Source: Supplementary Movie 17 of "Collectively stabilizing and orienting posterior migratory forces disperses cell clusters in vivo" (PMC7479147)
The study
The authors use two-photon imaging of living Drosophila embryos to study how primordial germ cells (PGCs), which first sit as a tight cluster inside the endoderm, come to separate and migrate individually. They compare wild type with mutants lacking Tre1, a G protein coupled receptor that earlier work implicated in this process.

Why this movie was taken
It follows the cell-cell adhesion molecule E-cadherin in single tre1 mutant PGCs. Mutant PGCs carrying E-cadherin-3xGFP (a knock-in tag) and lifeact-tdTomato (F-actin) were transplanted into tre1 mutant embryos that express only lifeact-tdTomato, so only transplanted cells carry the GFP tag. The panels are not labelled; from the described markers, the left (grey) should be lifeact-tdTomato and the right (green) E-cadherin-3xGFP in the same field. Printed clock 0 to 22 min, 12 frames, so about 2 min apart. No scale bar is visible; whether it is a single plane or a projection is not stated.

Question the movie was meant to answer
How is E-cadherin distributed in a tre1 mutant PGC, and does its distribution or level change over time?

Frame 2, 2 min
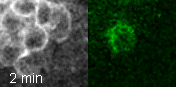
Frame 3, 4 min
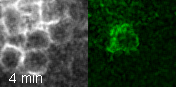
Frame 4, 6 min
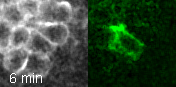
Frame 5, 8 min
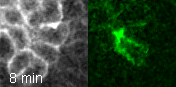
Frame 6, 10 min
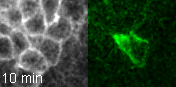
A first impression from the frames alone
A tre1 mutant PGC shows a transient rear-type E-cadherin bias without Tre1. Frames: from 2 to 16 min tagged E-cadherin is 1.5 to 2 times brighter on the cluster side, gathered into a narrow inner tip at 6 to 8 min and a V at 12 min. By 18 min the bias is largely gone because the outward side brightens. Known: in wild type, Tre1 signalling is linked to E-cadherin shifting toward the tail. My earlier reading of the apparently wild-type companion movie put its bias at up to about 1.6-fold, so the mutant's peak bias is similar. Inference: neighbour contacts alone may be enough to bias E-cadherin, and Tre1 may instead be needed to stabilise that bias or convert it into a thinning tail that lets go. One cell cannot establish this.

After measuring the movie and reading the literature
Mutant germ cell briefly gathers adhesion protein inward
In one of one mutant fly germ cell filmed, which lacks the receptor Tre1, the adhesion protein E-cadherin was brighter on the side facing its neighbours for at least ten minutes and then evened out, as the source paper already reports for this very cell.

Drosophila primordial germ cells leave their cluster with a tail pointing inward, and in wild type E-cadherin gathers in that tail. This movie follows one cell lacking the receptor Tre1. Everything below about the mutant rests on that single cell in one plane. No donor-only membrane marker exists, and the one causal test I could run was not significant.

The bias is real as brightness. The cluster-facing side is 1.4-1.6 times brighter at 0-4 min, 1.8-2.4 times at 6-16 min, then 1.26 at 18 min and 0.91 at 22 min. In all six frames from 6 to 16 min it stays above 1.4 under nine ways of drawing the bands, and it survives removal of the tip and correction for red bleed-through. The early frames are weaker. Whether it is more E-cadherin per unit membrane is not shown: interior pixels at the narrow end are also bright, as tilted or stacked membrane would make them.

The wild-type companion, also one cell, shows a rear bias of about 1.4-1.9 when its tail is visible at 10-14 min, so the measurement finds a known case. It was only about 0.9-1.4 after 16 min, weaker than the paper's description of lasting rear enrichment. No comparison of strength or duration between genotypes is justified.

The claim that a rear-type bias can occur without Tre1 is the authors' own conclusion. They report transient posterior enrichment in tre1 cells during brief directed migration and cite this movie; Figure 6b shows this cell with an arrow on its inner tip. They argue with myosin that Tre1 stabilises and orients an existing polarity, and one tre1 cell in movie S11 shows its myosin-rich side moving. Their model figure draws the mutant's E-cadherin as even, omitting the transient.

The cause remains open. From 0 to 10 min the cell moves away from its bright side in five of five intervals, as a rear should. From 10 to 22 min it moves toward the bright side in four of six, and the bias persists to 16 min. Over all 11 intervals the alignment is not significant (p = 0.10). Contacts alone could explain that persistence, but the bias fades while a broad contact remains at 18 min.

What is left unprinted is the ratio over time, since Figure 6c plots only membrane/cytoplasm. Supplementary Figures 1-6 were not offered and the 2008 paper could not be opened. The finding is sound but already reported; interest is low.

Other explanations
(1) Geometry: tilted or stacked membrane in a narrow inner end in one plane, about 25% as main cause. For: interior pixels biased 2.5-3.4 at 6-10 min, strongest when the cell is tapered. Against: ratio stays 1.66-2.09 at 6-16 min without the tip. A donor-only membrane marker is needed and absent.
(2) Neighbour contacts alone concentrate E-cadherin, about 18%. For: contact/free ratio 1.8-3.2 at 6-16 min, and the bias persists after movement turns inward. Against: at 18 min a broad host contact remains yet the contact/free ratio is 1.1; the paper says WT rear enrichment outlasts detachment, although my fixed-axis WT measure is weak there (0.9-1.4).
(3) Bleed-through, drift, bleaching, about 2%. Host green is 10-27 against inner 122-137; correction keeps the bias; mean donor signal rises from 62-80 to 88-107.
(4) Tre1 stabilises the bias or converts it to a releasing tail: about how long, not whether; one E-cadherin cell per genotype cannot test it. The paper makes the corresponding argument for myosin (Figs. 3, 4).

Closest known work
PMC7479147 (source, opened by passages and figures): same cell, same observation, same conclusion. Left as new: only the ratio over time and the note that the bias outlasts outward movement in this one cell.
PMC13273321 (opened, passages): E-cadherin in PGC transepithelial migration; no tre1 side bias in the passages read.
PMC2557050 (Kunwar 2008; tried, not in the open collection): according to the source, E-cadherin posterior in fixed WT PGCs and uniform in tre1.
PMC7588466 (abstract only): zebrafish PGC E-cadherin and front blebs; a different question.

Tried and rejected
Automatic segmentation with an all-field axis: leaked into hosts and the axis flipped. Convex-hull dipole against displacement: noisy, cosines -0.88 to 0.99 relative to tissue; repeated with hand outlines, p = 0.10, not significant. Lifeact as membrane normaliser: host and donor cortex are merged. Movie S18: all PGCs in the cluster carry the tag. WT/mutant comparison of peak or duration: one cell each and different segmentation methods, so no claim.

